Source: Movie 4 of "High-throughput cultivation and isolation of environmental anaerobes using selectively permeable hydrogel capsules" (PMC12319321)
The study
The authors enclose single microbes in hydrogel capsules (liquid core, solid permeable shell, about 30–40 µm across), incubate them without oxygen, and test the capsules as a tool for cultivating and isolating anaerobes.

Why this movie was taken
It belongs to a set (Movies 2–6) of known laboratory strains, each encapsulated from a fresh culture and incubated in its own medium under anoxic conditions before imaging. The strain in this file is not named in the available caption or frames; the study used seven bacteria and archaea, and Movie 3 is E. coli. The view is a single panel of one capsule, in greyscale transmitted light (phase-contrast-like appearance), with no fluorescent marker visible. The printed clock runs from 0.00 to 9.92 s over 99 frames, about 0.1 s apart. There is no scale bar; the incubation time before this recording is not known.

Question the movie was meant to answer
What do the microbes enclosed in the capsule do over about ten seconds, and does this differ between parts of the capsule?

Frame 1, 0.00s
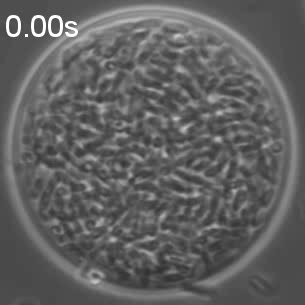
A dense population of rod-shaped microbes fills the liquid core of this capsule, most likely the descendants of one or a few founder cells. The hydrogel shell, seen as the smooth rim, normally lets nutrients and metabolic products diffuse through while holding cells in, so division without escape turns the core into a crowded microcolony. Taking the stated capsule diameter of 30–40 µm, the rods are roughly 2–4 µm long, and their contrast comes only from refractive index, so it does not report viability.

Neighbouring rods lie side by side in small patches whose orientation changes across the core, as expected when elongated cells pack tightly. Small ringed spots among them are probably rods viewed end-on or out of focus. Packing looks looser along parts of the inner margin, where a paler gap separates cells from the shell. At the lower edge the rim is interrupted and a dark, rod-like form extends outward; this could be a cell crossing a shell defect or one lying against the outside, and another rod lies free nearby.

Ten seconds is too short for appreciable growth, so the recording probes movement: swimming, jostling by neighbours, or Brownian motion, and whether crowding restricts it in some regions. One frame cannot yet tell.

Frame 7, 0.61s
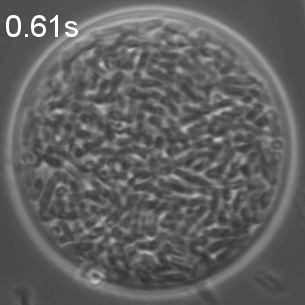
The packed rods are rearranging within a fraction of a second, so the core is a crowded but still fluid population rather than a rigid mass. Mobility is uneven. In the upper part of the core, rods shift by a fraction of a cell length, turn and come into or out of focus, while the parallel pair just below the centre keeps its position and neighbours, as do the ringed cells near the side margins. Tight side-by-side packing probably cages those cells, whereas slightly looser spots let others slip past. The gradual changes could come from swimming cells pushing neighbours or from Brownian motion. No rod makes a long, directed run inside the core.

Correcting the first note, the dark rod at the lower rim swings and shifts outward, and the rim behind it now looks almost continuous, so it was probably outside the shell, not crossing a defect. Another rod comes into view outside near the lower left, showing that free cells surround the capsule; their origin is unknown.

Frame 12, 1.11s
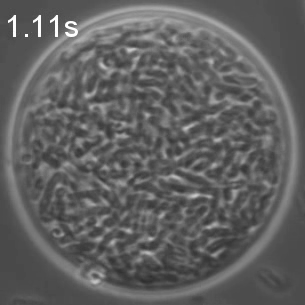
The core keeps splitting into mobile and caged zones, and rearrangement runs along the whole upper margin rather than in one corner. On the upper left, over about half a second, indistinct cells give way to several steep, roughly parallel rods; beside the upper right margin the arrangement changes at least as much. The change builds progressively, so neighbours are probably turning or rising into focus together, as crowded elongated cells do when one pushes the next. The parallel pair below the centre still holds its place, as does the ringed cell at the lower left, so local packing or position in the core seems to set who can move.

The ringed cell at the right margin fades from view, so, contrary to the last note, it was not firmly caged; it probably tilted or left the focal plane.

Outside the shell, the rod by the lower rim largely leaves view and the lower left one swings from upright to nearly flat, while the rod at the lower right only drifts. Such different motions argue against uniform flow and fit active swimming, though tumbling and focus changes could contribute.

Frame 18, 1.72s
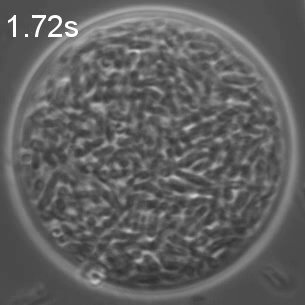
The packed rods keep shuffling locally without exchanging places over long distances, as expected when each cell is hemmed in by its neighbours. Beside the upper left margin, the steep rods stay roughly aligned while a bright gap gradually opens among them. Nearby, the cell with a bright crescent edge slowly loses it, probably by tilting or shifting in depth. Near the upper right margin, an elongated cell comes into clear view just inside the shell, and the rod below it becomes more sharply outlined.

The parallel pair below the centre and the ringed cell at the lower left still hold position, so caging there has lasted through every interval so far. The bright spot on the lower left rim is equally fixed and may be stuck to the shell.

Outside, the lower left rod keeps turning in the same sense, through flat and on to the opposite slope, while moving a little toward the capsule; the lower right one drifts by well under a cell length. A persistent turn of more than a quarter circle within about a second is fast for passive rotation of a rod several micrometres long and leans toward flagellar activity, but a tumbling path in depth could exaggerate it, so swimming remains unproven.

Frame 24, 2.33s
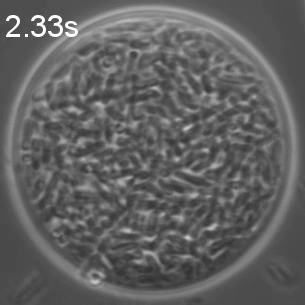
Rods are lining up along the inner face of the shell in the mobile upper left zone. A dark rod becomes distinct there first, lying parallel to the wall, and a second follows more gradually further down the same margin. A wall leaves an elongated cell few orientations except lying along it, so steric alignment probably explains this, whether swimming or Brownian jostling delivers the cells. They seem to rise into focus rather than travel in from the side, so the pale gap described earlier was probably accessible fluid, perhaps with out-of-focus cells, rather than truly empty space.

Slightly deeper in the core, a steep rod with a dark end sharpens where a bright gap had been. Near the upper right margin, the elongated cell that had come into view blurs again, while the one below keeps its place but changes outline, consistent with tilting. The pair below the centre remains caged.

Outside, the lower left rod turns steeper without travelling far, and the lower right one barely moves, which still does not establish swimming.

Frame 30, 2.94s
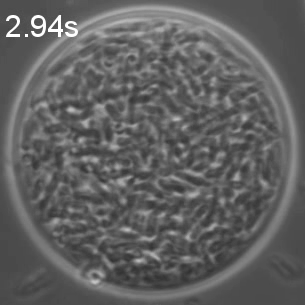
The rods near the upper left wall keep turning in three dimensions while staying almost in place, so reorientation and depth changes account for more of the motion here than travel. The steep rod with the dark end shortens into a compact ring over the interval, as expected if it tips toward end-on. This supports the earlier guess that ringed spots can be rods seen along their axis. Along the shell, the upper wall-aligned rod gradually fades as the lower one sharpens, both still parallel to the wall, so alignment outlasts each cell's time in focus.

The steep parallel group just inside blurs into an indistinct patch, showing that such local order lasts only a second or two. Below it, a bright gap widens steadily and an oblique rod sharpens, probably as neighbours shift.

The pair below the centre remains caged, with only its outlines changing. Outside, the lower left rod now turns slightly back toward flat while the lower right one drifts by less than about 1 µm; these small changes are within Brownian reach, though the lower left rod's longer earlier turn is harder to explain that way.

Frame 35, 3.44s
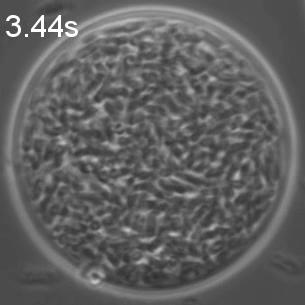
Cells beside the upper left wall keep reforming short-lived local order: within the patch that had blurred, an oblique rod with a bright edge gradually sharpens as neighbours turn or change depth. Just below, the bright gap that had been widening narrows and dims, so fluid pockets open and close within about a second. The wall-aligned rod stays parallel to the shell as it softens, and one ringed cell above opens into a hook, probably by tilting. The pair below the centre and the small ringed cell above it stay caged.

Outside, a rod enters above the capsule and travels past the upper left of the shell, covering roughly 2–3 µm in half a second. The lower left and lower right rods move far less over the same time, so a shared current does not explain it, and the distance exceeds what diffusion normally gives a rod this size; it is probably swimming. The lower left rod swings from oblique to nearly flat in about 0.2 s, then blurs. That is fast for passive rotation of a rod perhaps 4 µm long, so flagellar activity is possible there too, though tilt in depth can exaggerate the angle.

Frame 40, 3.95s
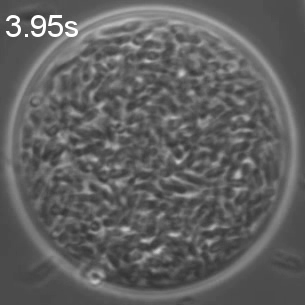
The core's outer layer keeps ordering along the shell. In the upper left, dark rods sharpen into an almost continuous file parallel to the wall, with a clearer pale fluid gap behind them, and an elongated cell near the top gains a crisp outline. Further down the left margin, a small ring emerges over about 0.2 s. If it is a rod seen end-on, it too may lie along the wall, which runs roughly vertically near the capsule's equator; a small round particle is also possible.

Just inside this layer, the oblique rod with the bright edge slowly bends out of its straight outline, probably as it tilts beneath neighbours. A V-shaped bright gap also develops gradually near the centre, above the still-caged pair, so mobile and caged cells can sit only a few cell lengths apart.

Outside, the rod above the capsule keeps going in the same direction by about another 2 µm, which strengthens the reading that it swims. The lower left rod turns steadily from flat to oblique over half a second and brings its inner end up to the shell; that slower approach could be passive.

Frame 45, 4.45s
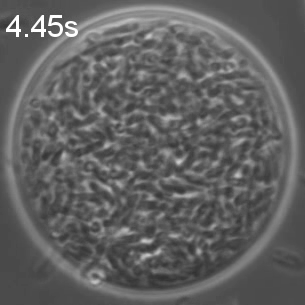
The wall layer keeps its order while individual cells shift along it. In the upper left, the dark file stays parallel to the shell, but its lower end retreats slightly toward the top, by less than 1 µm. That could be a rod sliding along the wall or just its tail leaving focus. Below, a bright slit opens gradually beside an oblique rod, so some fluid space is freed there.

Cells near the upper right wall, previously short and indistinct, lengthen into a few nearly parallel rods, probably by tilting into the focal plane. Further down that side, a dark tip progressively sharpens against the shell, showing that cells can reach the wall there too.

The lower member of the pair below the centre stays put while the upper one blurs, so caging restricts position more than tilt or depth. The nearby V-shaped gap shrinks but persists.

Outside, the rod beyond the upper left shell continues on its course for roughly another 3 µm and is now leaving the view. The lower left rod blurs with its end against the shell and the lower right one barely moves. Neighbours resting while one cell runs about 5–6 µm per second makes swimming by that cell much likelier than flow.

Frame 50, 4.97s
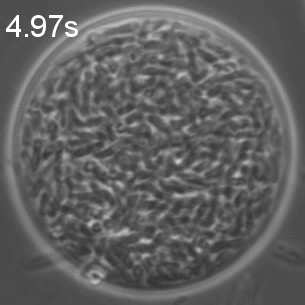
Cells across the core gain new neighbours in focus through many small, staggered changes rather than one coordinated movement. A compact ring among the upper left cells develops from a hook over about 0.3 s, the dark tip at the right wall fades over a similar time, and the small ring at the left margin weakens into a hook. These events overlap without coinciding, as expected if each cell tilts or changes depth when its own neighbours allow.

The wall-aligned file at the upper left keeps its orientation but softens at its lower end, more consistent with cells leaving focus than with the sliding I suggested earlier. The central V-shaped gap shrinks to a spot as neighbours close in. The pair below the centre and the dark ringed cell deeper in the lower left hold position throughout, so their caging survives.

Outside, the rod beyond the upper left shell leaves the view, and the lower left rod becomes sharper with its inner end still against the shell. A new blurred cell rises from below toward the lower right of the capsule, while the lower right free rod barely drifts.

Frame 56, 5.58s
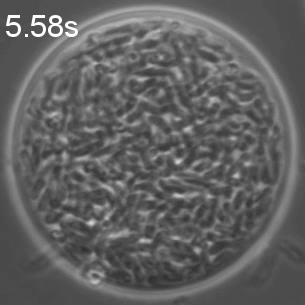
Rods in the mobile upper left keep exchanging one short-lived arrangement for another, gradually, which fits cells tilting and changing depth among neighbours. A nearly horizontal rod, which met the base of a steep one to form an L, fades over about half a second, while the steep rod's bright edge persists but shortens from below. Closer to the shell, a steep cell gains a U-shaped bright outline, and toward the centre oblique rods sharpen into a crossed pattern, probably overlapping at slightly different depths. The compact ring among the upper left cells holds its place, so it was not a momentary flicker.

The pair below the centre stays caged, but the dark ringed cell deeper in the lower left loses its ring. My claim that it was firmly held therefore needs softening: its cage lasted seconds, but did not prevent tilt or a change in depth.

Outside, the blurred cell at the lower right advances about 3 µm along the shell, turning to run with the rim, while the other rod a few micrometres away shifts much less. That difference between close neighbours points to swimming along the shell rather than Brownian motion or a common flow.

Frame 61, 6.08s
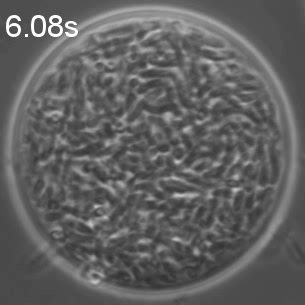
Local order keeps forming and dissolving in the upper left. The steep rod whose bright edge was shortening now gains a longer dark body over about 0.3 s, and that edge shifts inward, probably as the cell tilts into the focal plane. Its wall-side neighbour keeps a bright base while the sides of its U-shaped outline soften. Toward the centre, one arm of the crossed pair fades while a nearly horizontal rod darkens below, which supports overlap at different depths.

The right side is not static either. Near the upper wall an oblique rod turns flatter, while short steep rods farther down sharpen into a parallel row and others line the wall. Side-by-side packing therefore forms well away from the upper left. The pair below the centre stays caged even as a dark rod emerges just above it, and a clear ring appears in the lower left, showing that cells there also tilt or change depth.

Outside, the blurred cell slips between the shell and the lower right rod, covering roughly 3–4 µm in half a second and fading as it goes. The rod it passes turns steeper but barely travels, perhaps nudged by the passing cell. This is a sustained, directed run of about 6 µm per second, so at least some free cells almost certainly swim.

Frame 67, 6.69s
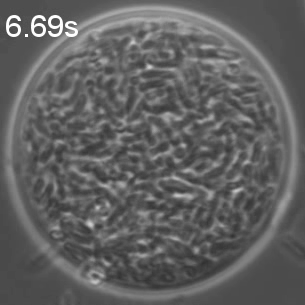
Rods in the upper left keep the same mix of wall order and interior turnover. Along the shell, a dark rod sharpens and seems to lengthen parallel to the wall over about half a second, probably by tilting into focus. Just inside, the bright edge beside the steep cells curves into a J as neighbouring rods become more oblique. Lower on the left side, a bright-ringed cell holds steady until about 6.5 s, then dims within 0.2 s, so a cell can keep its position and still tilt or change depth quickly.

A stack of nearly horizontal rods at the upper centre stays together and sharpens, making it a second caged group beside the mobile zone. The pair below the centre also holds. On the right, however, the row of short steep rods loosens and turns more oblique, so that packing was short-lived.

Outside, the faint cell that passed the lower right rod continues up the outer face of the shell, while that rod drifts only slightly. Following a curved surface is common in swimming rods, though here the cell is too faint to follow with confidence. Another faint cell comes into view below the capsule.

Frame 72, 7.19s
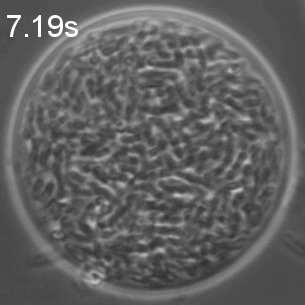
Rods in the mobile upper left trade one wall-aligned arrangement for another. The long rod near the top of that margin loses its crisp outline, while farther down an oblique rod steepens over about 0.3 s and comes to lie beside another, both parallel to the shell. Wall alignment thus re-forms with different cells, probably by tilting under steric constraint. Just inside, the J-shaped edge breaks up within about 0.2 s, and a short bright slit later opens between steep rods. In the lower left, two dark oblique rods fade, so that region is mobile too. The upper-centre stack and the pair below the centre remain caged.

Outside, the cell below the capsule heads for the rim, covering roughly 2–3 µm in half a second and changing between a ring and an elongated form as it tilts. The lower left rod, only a few micrometres away, merely flattens, and the lower right one barely drifts, so a passing current is an unlikely cause. This is a second direction of travel among free cells, which again favours swimming.

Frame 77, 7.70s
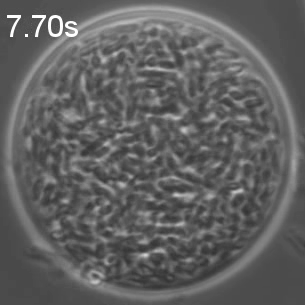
Rods in the mobile upper left draw apart while keeping their steep alignment. The short bright slit between them lengthens over about 0.3 s to roughly one cell length, then holds, and a broader bright pocket opens at its lower wall-facing side by about 7.5 s and stays. Crowded rods probably leave such fluid gaps when neighbours tilt or sink together. The bright patches could also be phase halos from cells just out of focus, so they do not prove empty space.

Elsewhere, a compact ring emerges near the lower left wall by about 7.5 s and persists, fitting a rod tipping end-on, while the dark oblique rod deeper in that region fades. The curved row of rods on the right also loses definition. The upper-centre stack and the pair below the centre hold position, so caged groups still outlast the local turnover around them.

Outside, the cell that approached from below meets the shell at about 7.3 s, turns to lie along it and runs some 3 µm up its outer face toward the lower left rod. That rod turns gradually through flat to the opposite slope without travelling far. A swimmer that hits a wall and then follows it would move this way.

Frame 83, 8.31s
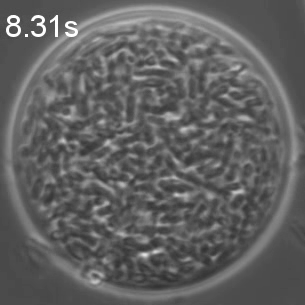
Rods in the mobile upper left refill the fluid pocket they had left open. From about 7.9 s a compact dark cell end appears at the pocket's wall-facing side and then sits within it, while a nearly horizontal rod darkens above, so the space was at least partly accessible to cells. The move covers only about a micrometre and could be one rod tilting in. The bright slit nearby shortens from below, and toward the centre a steep rod sharpens from about 8.0 s and stays.

Wall order spreads as well: rods near the top of that margin sharpen parallel to the shell, and new cell outlines appear along the left wall. The upper member of the caged pair now continues outward as a dark oblique line. At roughly 7–9 µm it is probably several rods end to end, or an undivided chain. The upper-centre stack and the pair hold position, but the ring near the lower left wall fades, so its end-on pose lasted under a second.

Outside, the cell running up the shell reaches the lower left rod at about 7.9 s. Their outlines merge and cross, and by about 8.2 s at least one lies obliquely along the shell. The overlap hides which cell is which.

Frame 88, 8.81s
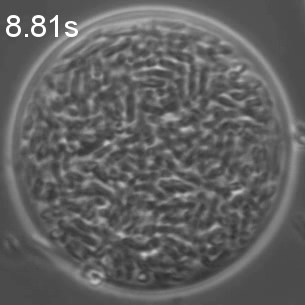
Rods in the mobile upper left are gaining side-by-side order. Along the shell, several sharpen steadily into a near-continuous wall-parallel layer. Just inside, the single bright slit gives way by about 8.6 s to a dark steep rod edged on both sides, and a neighbour gains a U-shaped end from about 8.5 s. The pocket dims and its compact cell end softens, probably as cells tilt within it. The steep rod toward the centre stays fixed.

To the right of the still-caged upper-centre stack, steep rods sharpen into a parallel row meeting it nearly at right angles, so small aligned domains abut. The long oblique line fades unevenly, its inner part first, making several rods end to end likelier than one chain. The pair's lower member holds.

Outside, the two cells that had met at the lower left of the shell separate. One moves away by roughly 3–4 µm in half a second; the other stays lying along the shell. The departing cell keeps about the pace of the one that arrived, so it may be the same swimmer passing through, but their overlap leaves that uncertain. Another free cell appears against the right rim.

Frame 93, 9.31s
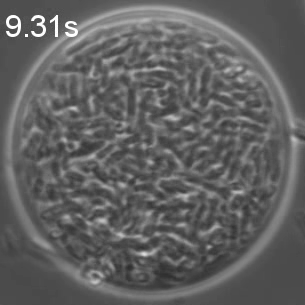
Rods in the mobile upper left settle into two abutting aligned domains. The wall-parallel layer keeps its order, while the rod beneath its lower end swings from oblique to nearly horizontal by about 9.1 s and then holds, meeting a row of evenly spaced steep rods almost at right angles. The U-shaped cell end opens into a hook, probably by tilting, and the steep rod toward the centre stays fixed.

The right side orders too: steep rods near that wall gradually sharpen into a row roughly parallel to the shell, as expected if confinement aligns cells all around the core. The upper-centre stack persists, but its uppermost rods blur. The pair's lower member holds, and the oblique line beside it sharpens again, so its earlier fading was probably a depth change rather than dispersal.

Outside, the cell at the right rim changes from a compact form to an elongated rod pointing at the shell, probably by tipping. At the lower left, the departing cell slows and then lingers, blurred, while its partner stays along the shell. A swimmer can stop or turn in depth, so the pause does not undo the evidence from its run.

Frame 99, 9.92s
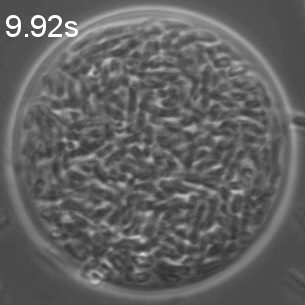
Rods in the upper left lose part of the right-angled order they had just formed, so even neatly abutting domains last only about a second. The nearly horizontal rod above the steep row tilts and blurs from about 9.6 s, while several ringed outlines gather deeper in, as expected if rods tip toward end-on. The upper-centre stack shortens from its left end, so its cage is now loosening. The wall-parallel layer and the steep rod toward the centre persist. On the right, a ring replaces part of the steep row, but rods against the shell stay aligned.

Outside, the rod at the right rim flattens and shifts about 1–1.5 µm along the shell, mostly after 9.6 s; swimming is possible, but pivoting or a Brownian step could also explain it.

Over ten seconds, mobility falls from the margin inward. After one second the arrangement of rods still correlates about 0.8 with itself around the centre but only about 0.5 near the shell, and it is lost fastest along the whole upper margin, left, top and right alike. A few rods below the centre keep their places throughout. Crowding thus probably limits travel more than tilting. Free cells outside made directed runs, so swimming may drive some of the jostling inside, but that remains unproven.

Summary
A hydrogel capsule confines a dense population of rod-shaped microbes, probably descended from one or a few founders, while its shell should let nutrients and products diffuse. Ten seconds is too short for appreciable growth, so the movie reports movement within a crowd. Throughout, enclosed rods tilt, turn and change depth more than they travel, and the core does not rotate as a whole. Cells along the whole upper margin rearrange fastest: in the upper left, for example, steep parallel rods appear by 1.1 s, fluid gaps open and close, and right-angled domains form by 9.3 s, then partly dissolve by 9.9 s. Rods along the shell there align with the wall from about 2.3 s, and this order recurs although individual cells leave focus. Rods just below the centre, including the lower member of a parallel pair, keep their places throughout, and a stack at the upper centre holds from about 6 s before loosening after about 9 s. Outside, some free rods only turn and drift, but others make directed runs of roughly 5–7 µm per second: one above the capsule (2.9–4.8 s), one along the lower right shell (5.0–6.4 s), and one that reaches the shell from below at 7.3 s and follows it.

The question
The movie answers this largely. The enclosed microbes jostle, tilt and swap focal planes, with no long directed run seen in the core. Behaviour does differ between regions, mainly from centre to margin: after one second the arrangement of rods correlates about 0.8 with itself around the centre, 0.65 midway and 0.5 near the shell. Among the outer sectors, the upper left, top and upper right lose their arrangement fastest and the lower right most slowly. The contrast is graded, and one focal plane cannot separate travel from depth change or exclude an optical difference between the thick middle and the thin margin. Free cells outside probably swim, because nearby free rods stay put while they run. Whether the enclosed cells are the same strain and are driven by swimming is not shown. In a companion movie of another capsule, clustered rods stay almost fixed, so such jostling is not common to every encapsulated culture, but that movie prints no clock and is not a killed control of this strain.

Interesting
First, the calm centre and restless margin. Confined droplets of motile E. coli can form an immotile core inside a motile shell because oxygen is used up in the middle (PMC12541401), but those droplets are millimetres wide and aerobic, whereas this capsule is tiny and was incubated without oxygen. Tighter packing at the centre is my guess; I am fairly sure of the gradient, less of its cause. Tracking sparsely labelled cells in confocal stacks at several densities, with killed cells, would test it.

Second, rods recurrently align along the shell (2.94, 4.97 and 9.92 s) and form small aligned patches with other orientations beside them. Dense motile E. coli likewise form aligned microdomains and show caging with occasional escape as density rises (PMC11238424), and walls align growing E. coli in slits (PMC5493932). Here steric confinement is the likely cause; cell-to-cell adhesion could also hold the caged groups. Motility or adhesion mutants, once the strain is known, could separate these.

Third, swimmers lie outside the capsule, and at least two follow its outer face. They could be unencapsulated cells carried over or escapees; I am sure they are outside and fairly sure they swim, but not of their origin. Washing capsules, then following the shell and surrounding medium by time-lapse from low density, would tell; tracer beads would exclude flow.

